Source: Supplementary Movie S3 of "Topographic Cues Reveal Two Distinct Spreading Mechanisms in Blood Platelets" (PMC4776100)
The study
The authors film isolated human blood platelets on fibrinogen-coated PDMS, either smooth or carrying a square lattice of holes, and measure cell area, outline and thin (filopodia) or broad (lamellipodia) protrusions over time.

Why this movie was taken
It is a close view of one platelet on the structured substrate. The holes are about 2.8 µm wide, 1.1 µm apart and about 0.54 µm deep; the whole surface is coated. Thrombin was added to trigger spreading, at 37 °C and 5% CO2. Left: overlay of the plasma membrane dye CellMask DeepRed (red) and Alexa Fluor 488 fibrinogen coating (gray), which shows the lattice. Right: membrane channel alone, inverted, so stained membrane is dark. White arrows mark positions chosen by the authors. Fluorescence, one frame every 1.5 s; printed clock (hh:mm:ss) runs from 00:00:00 to 00:07:49. Scale bar 5 µm. Images are rotated to align the lattice with the frame.

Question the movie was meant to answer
How do the platelet's outline and protrusions change over time, and how does its edge behave at the holes and between them?

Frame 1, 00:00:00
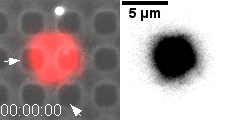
A platelet is an anucleate cell fragment that seals damaged vessels by flattening onto adhesive proteins such as fibrinogen. From other work, thrombin cleaves PAR1 and PAR4 receptors, raising calcium and activating Rho-family GTPases. Integrin αIIbβ3 switches to its high-affinity state and grips fibrinogen, while the marginal microtubule coil reorganises and actin assembles into filopodia (bundles) and lamellipodia (branched sheets). Spare membrane for spreading comes from the folded surface-connected canalicular system.

Here every surface is coated, including the holes, so the lattice tests geometry more than ligand supply: an edge arriving at a hole must bend down about half a micrometre, bridge the gap, or stay on the ridges. Only the membrane is labelled in the cell, so actin and integrin activity must be inferred from its shape.

The platelet is still compact and nearly round, with a body just under 5 µm across that straddles two neighbouring holes and the ridge between them. No filopodium or distinct lamellipodium is resolved, so it has probably settled and rounded up but barely begun to spread. The diffuse halo is probably out-of-focus light from a thick body, though it could hide a thin early rim, and the saturated stain also hides whether membrane enters the holes beneath.

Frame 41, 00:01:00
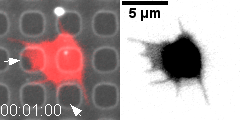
The platelet has gone from rounding up to active spreading, putting out filopodia one after another and then starting a lamellipodium. The first filopodium is there within about 3 s. It lengthens slowly, then at 4–6 µm/min from about 13 s to 31 s, and at about 2 µm/min after that, perhaps as actin monomer or spare membrane limits elongation or as the adhering tip meets load. A second one appears at about 13 s beside the left hole and sweeps more than 1 µm sideways within 10 s. It then stays put with its tip at the far rim of that hole, as a free filopodium would on catching hold. Others follow around the cell, mostly along ridges or hole rims, suggesting, without proving, that topography helps guide or retain them.

From about 45–49 s, a thin sheet fills the space between the neighbouring filopodia at the arrowed left hole. By 60 s it covers much of that hole, leaving its far side open. Arp2/3-branched actin probably pushes the sheet while filopodia act as anchored struts. Whether it bridges the hole or lines it is not resolved, but on flat prints platelets span uncoated gaps of up to 4–5 µm along filopodia (PMC3197646), so bridging is plausible.

Meanwhile the thick body shifts almost 1 µm away from the sheet, onto the neighbouring hole. The halo shrinks as the lattice sharpens, so much of it was defocus, and its loss cannot measure flattening.

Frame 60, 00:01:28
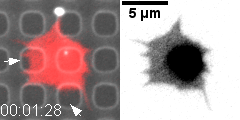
The platelet now spreads mainly by lamellipodium, webbing its filopodia into one continuous sheet. Its area rises from about 26 to 34 µm² as the sheet extends from the left hole toward the upper and lower filopodia, absorbing their bases. The edge on the ridges moves fastest, at about 4 µm/min, from 1:04 to 1:22. Arp2/3-branched actin probably drives this, with the filopodia as adhesive struts; edges strung between their tips suggest tension as well as guidance. The lower-right filopodium behaves like such a strut, its tip staying in place on the ridge. The upper-left one instead shortens by at least 0.5 µm after 1:07.

Topography now matters more visibly. At the arrowed left hole the middle of the edge gains no more than about 0.2 µm in 28 s and stays notched, flanked by spikes near the rims, while the sheet advances 1.0–1.7 µm on the ridges above and below. At the upper hole it hugs the rim, and at the lower arrowed hole it has barely entered. Poor anchorage or bending cost at the holes could explain this.

The dense body becomes rounder and slightly smaller, consistent with material feeding the sheet, though saturation hides its thickness. By 1:28, short new spikes emerge on the formerly quiet right side, so spreading is becoming less one-sided.

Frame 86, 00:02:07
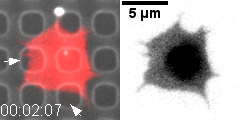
The platelet is now spreading on its formerly quiet side, again with filopodia first and lamellipodium after. A spike lengthens along the ridge below the right-hand hole, while others appear at the upper right from about 1:34 to 1:48. By 2:07 sheet has filled in behind them, leaving a taut, slightly concave edge on the ridge beside that hole. At the upper hole the sheet follows the near rim, absorbing a small spike there, and a point extends up the adjoining ridge. On the ridge at the lower right, the sheet climbs about 1 µm along a filopodium whose tip does not move. This supports filopodia as anchored templates for the sheet, probably through Arp2/3-driven filling.

Holes still hold the edge back: the left notch hardly moves, and the lower arrowed edge gains only about 0.2 µm.

Filopodia are not all fixed struts. The upper one lengthens by about 0.6 µm, swings sideways by about 1:50, then shortens, so its tip was probably loosely attached. The lower-left one lengthens by nearly 1 µm, whereas the upper-left one shortens by only a few tenths.

The dense body stays put but shrinks, with a more graded border and sheet now surrounding it, consistent with flattening and contents retained centrally.

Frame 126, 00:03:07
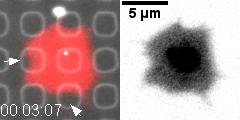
The platelet is now flattening its body more than gaining ground, probably by unfolding stored canalicular membrane into the sheet. Its area grows by only about 4 µm² in this minute, against about 8 in the 39 s before. The dense core shrinks from about 4 µm across to roughly 4 by 3 µm, mainly by losing its lower part, while the surrounding sheet stains more strongly, especially beneath it. Remaining granules and folded membrane probably stay in that core, as organelles do in other activated platelets (PMC8131365), though neither is labelled.

The lamellipodium fills the concave edge between the right-hand spikes by about 0.4 µm, making that side straighter and slightly outward. It also creeps about 0.4 µm past the near rim of the upper hole, so holes slow the edge without strictly stopping it. At the arrowed left hole, the notch instead begins to deepen, by 0.1–0.3 µm and mostly in its lower half, suggesting weak anchorage or contractile pull there, while the flanks on the ridges hold. The lower arrowed edge barely changes.

The lower-left filopodium shortens by about 0.8 µm from about 2:13, leaving a stub; the later fading of other spikes is uncertain because focus softens from about 2:50.

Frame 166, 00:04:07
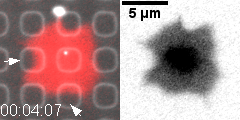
The platelet is now reshaping more than spreading, giving up membrane over holes while holding or extending it on ridges. At the upper hole, where the sheet had crept past the rim, its edge retreats by roughly 0.4 µm, mostly between 3:50 and 4:07, leaving a curved notch beside the upper filopodium. The arrowed left notch deepens by about 0.4 µm and rounds, mainly by 3:37, and the small spike that had reached its far rim merges into the upper flank. On the right, the sheet gains about 0.6 µm along the upper ridge but only about 0.2 µm beside the hole, so that side bows slightly inward.

Concave arcs strung between ridge-held corners are what cortical or membrane tension would produce if integrin anchorage were stronger there. Actomyosin pull, weaker actin assembly, or both could retract the edge; neither is labelled. The lower arrowed edge remains stalled.

The dense core changes little in size, its border softening as it shifts slightly toward the left notch, so flattening has slowed. Side spikes are clear again at 3:37, so their earlier fading was largely defocus rather than retraction.

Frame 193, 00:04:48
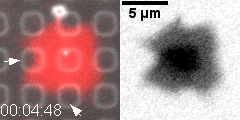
The platelet now loses its hold over the lower arrowed hole. The edge there, stalled for more than two minutes, snaps back by about 0.4 µm, most of it in roughly 10 s after 4:27, and becomes concave. Such a sudden step after a long stall is what would be expected if weak adhesions over the hole gave way under steady tension, though a local loss of actin support could do the same. On the ridges the edge gains meanwhile: the corner below the right-hand hole advances about 0.2 µm and sheet broadens around the base of the lower-right filopodium, again pairing ridge-held gain with loss over a hole.

At the upper hole, the sheet slowly refills about 0.2 µm of the notch left by its earlier retreat, mostly after 4:30. That retreat was therefore partly reversible, probably through renewed Arp2/3-driven actin assembly or reduced local tension. Holes thus set a local balance of protrusion and retraction.

The left notch looks more like a V than an arc, but blur may exaggerate this. A dense streak persists at the hole's corner along its lower flank; it could be folded or dipping membrane.

The core stays central and keeps the same slanted outline; its softer border by 4:48 coincides with defocus, so further flattening is uncertain.

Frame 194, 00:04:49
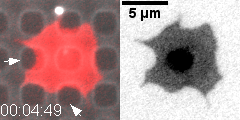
The platelet itself probably changed little in these 1.5 s. Focus jumped back, and it shows an edge already hung as concave arcs between ridge-held corners. The sheet curves inward at the left, upper and lower arrowed holes, and slightly beside the right-hand hole. Thin filopodia extend from the upper-left and lower-right corners along the ridges, too fine to see clearly in the blur, so they did not grow just now. This pattern supports cortical tension between stronger ridge anchorages.

The sharp view confirms the withdrawal at the lower arrowed hole, where the edge is at least as concave as it seemed, and the upper edge also stays where its partial refilling had left it. The left notch is a smooth arc, so its apparent V was probably a focus effect.

The dense core now looks like a compact disc about 3 µm across, so its soft border was largely defocus, not spreading contents. The edges over all four holes sharpen together with those on the ridges, to the same width of about 0.3 µm, while the ridge tops brighten and the crisp outlines of the hole walls fade. This hints that the sheet's edge spans each hole near the ridge tops rather than lining it, though half a micrometre is hard to resolve.

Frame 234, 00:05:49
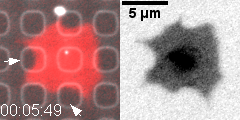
The platelet now largely holds its outline, with protrusion and tension close to balance, and keeps building only on its right. There the lamellipodium gradually fills the shallow concavity beside the hole, advancing about 0.2 µm and making that side straighter, so local actin-driven protrusion probably continues. The left, upper and lower notches move by about 0.1 µm or less, and total area hardly rises.

The dense core appears to change from a compact, roughly 3 µm disc to a narrower, oblique wedge with a graded fringe, mostly after 5:09. Much of this is probably optical: focus drifts back toward the hole walls over the same time, and under similar focus before 4:49 the core already had the same slant. Some narrowing may be real, through settling contents or actomyosin pull, but the whole core region keeps an area of about 7 µm², so there is no clear sign of further flattening. It is nevertheless about 30% smaller than a minute and a half earlier in comparable focus, so stored membrane and contents had gone on feeding the sheet until about then. The spikes' fading may also be defocus.

The hole rims are now crisp while the platelet's edges are softer, by the same amount over holes and on ridges. That fits an edge lying above the hole walls, as hinted earlier, but does not prove it.

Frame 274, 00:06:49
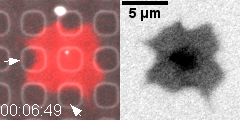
The platelet gives back the lamellipodium it had just built beside the right-hand hole. The edge there is almost straight until about 6:19, bows inward by 6:30 and draws in fastest after about 6:35. By 6:49 it has lost roughly half a micrometre and forms a notch at the hole's near rim. Meanwhile, the corner on the ridge below advances about 0.2 µm and the upper corner holds. Defocus would not readily produce these opposite movements, so this is probably real local retraction.

The late acceleration could mean that weak adhesions over the hole gave way under cortical or actomyosin tension, while integrins on the ridges held; local actin disassembly could do the same. All four sides now curve inward at holes, so the earlier filling was only temporary.

The left, upper and lower notches barely move. The upper-left filopodium looks shorter in some frames, but its tip is fading into the background, so retraction is not established. The lower-right one still ends at the same place on its ridge. The core remains an oblique wedge and shrinks only slightly, so its flattening has slowed.

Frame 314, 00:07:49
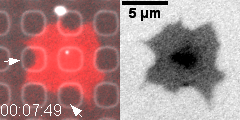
The platelet has settled into a near-balance, largely holding its ridge-anchored star shape, at about 50 µm², while remodelling its edge locally. On the ridge beside the lower arrowed hole, sheet thickens the base of the lower-right filopodium into a tapered wedge, gaining about 0.3 µm. Its faint tip stays within a few tenths of a micrometre of where it reached by about 1:07. This again suggests that an anchored filopodium can template Arp2/3-driven filling.

Beside the right-hand hole, the notch is redistributed rather than simply refilled: its upper part regains about 0.1 µm and straightens while its lower part draws in. The sharpest step, about 0.4 µm beside the ridge-held corner below, comes only in the last 6 s, so it may be a passing fluctuation. This fits continuing tension with protrusion nearby. The left notch shallows slightly around 7:20 and returns, and the upper notch shows little lasting change.

A faint dark rim runs along the concave edge over the lower hole throughout, perhaps folded or bunched membrane. It intensifies into a small dense spot in the last two frames, too late to tell whether the spot lasts. The core stays central and shrinks little, so flattening has nearly stalled. Spreading over nearly eight minutes thus ends with corners on ridges and concave edges at holes, although unlabelled actin and integrins leave the cause open.

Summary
Thrombin-activated platelets assemble actin and grip fibrinogen through αIIbβ3, probably unfolding stored membrane as they flatten. This platelet began as a compact body about 5 µm across (0:00). It put out its first filopodium within 3 s, started a lamellipodium by 49 s, and joined most filopodium bases into one sheet by 1:28. Its slower right side repeated this order by 2:07. Area rose from about 26 µm² (1:00) to 41 µm² (2:07), 48 µm² (4:00) and 50 µm² (7:49), reaching roughly 8–9 µm across. Compared in similar focus, the dense core shrank through about 5:00 and only slightly after, consistent with flattening that slows.

Outward growth slowed after about 2:10 and was nearly over by 4:00, when edge remodelling took over. The left-hole edge drew back mainly between 3:07 and 3:37 and stayed concave. The upper-hole edge advanced, retreated by 4:07 and partly refilled. The lower-hole edge snapped back about 0.4 µm just after 4:27. The right-hand edge filled in until about 6:15, then lost about 0.5 µm by 6:49. By 7:49 the platelet was a near-stable star with corners on ridges. Integrin anchorage on ridges under cortical or actomyosin tension would explain this, but neither was labelled.

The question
The outline changes from round to spiky, then to a sheet with concave sides, as filopodia come first and lamellipodium fills between them (0:00 to 2:07). At holes the edge stalls, advances temporarily or retracts; between them it mostly holds or extends as ridge corners (4:07, 4:35, 6:49, 7:49). One lower-right filopodium keeps its tip on a ridge from about 1:07 to the end while the sheet climbs about 3 µm along it. Holes are not absolute barriers: the sheet fully covers the central hole and partly enters others.

The movie answers the outline and edge behaviour clearly for this one platelet, but the whole question only partly. In the authors' Movie S4, another platelet on a similar lattice covers both arrowed holes and ends nearly round, so a star is not the only outcome. Without a matched smooth control, this movie cannot show that topography is the cause. Edges over holes and on ridges come into focus together, which favours bridging near the ridge tops, but the depth is close to the resolution limit. Focus drift makes the smallest changes uncertain.

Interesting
1. The hole edges do not behave alike: the left one stays retracted, the lower one gives way suddenly after a long stall, and the right one fills and then withdraws. This could reflect local differences in adhesion or contractility. I am fairly sure of the movements, not of the cause; in other cells on micropatterns, concave arcs form even without myosin IIA (PMC8391736). Image LifeAct-labelled platelets made from stem-cell-derived megakaryocytes alongside a dye-labelled anti-β3 Fab that does not block binding, and add para-amino-blebbistatin to see whether the arcs relax.

2. The core looks like a round disc at 4:49 and an oblique wedge by 5:49. Much of this is probably focus, because the same slant was there before 4:49, but some narrowing remains in similar focus. I have low confidence in a real redistribution. Label granules and tubulin, image in three dimensions, and compare myosin inhibition with microtubule depolymerisation; in platelets activated another way, organelles still gathered centrally without microtubules (PMC8131365).

3. A dense streak at the corner of the left hole (from about 3:50, faintest when focus is near the ridge tops just after 4:49) and a dark rim along the lower-hole edge (from about 4:50, with a spot at 7:49) may be folded membrane left by a retracting edge, or membrane dipping into the hole. Both last minutes, but their nature is uncertain. Test with super-resolution membrane imaging followed by electron microscopy of the same platelet.

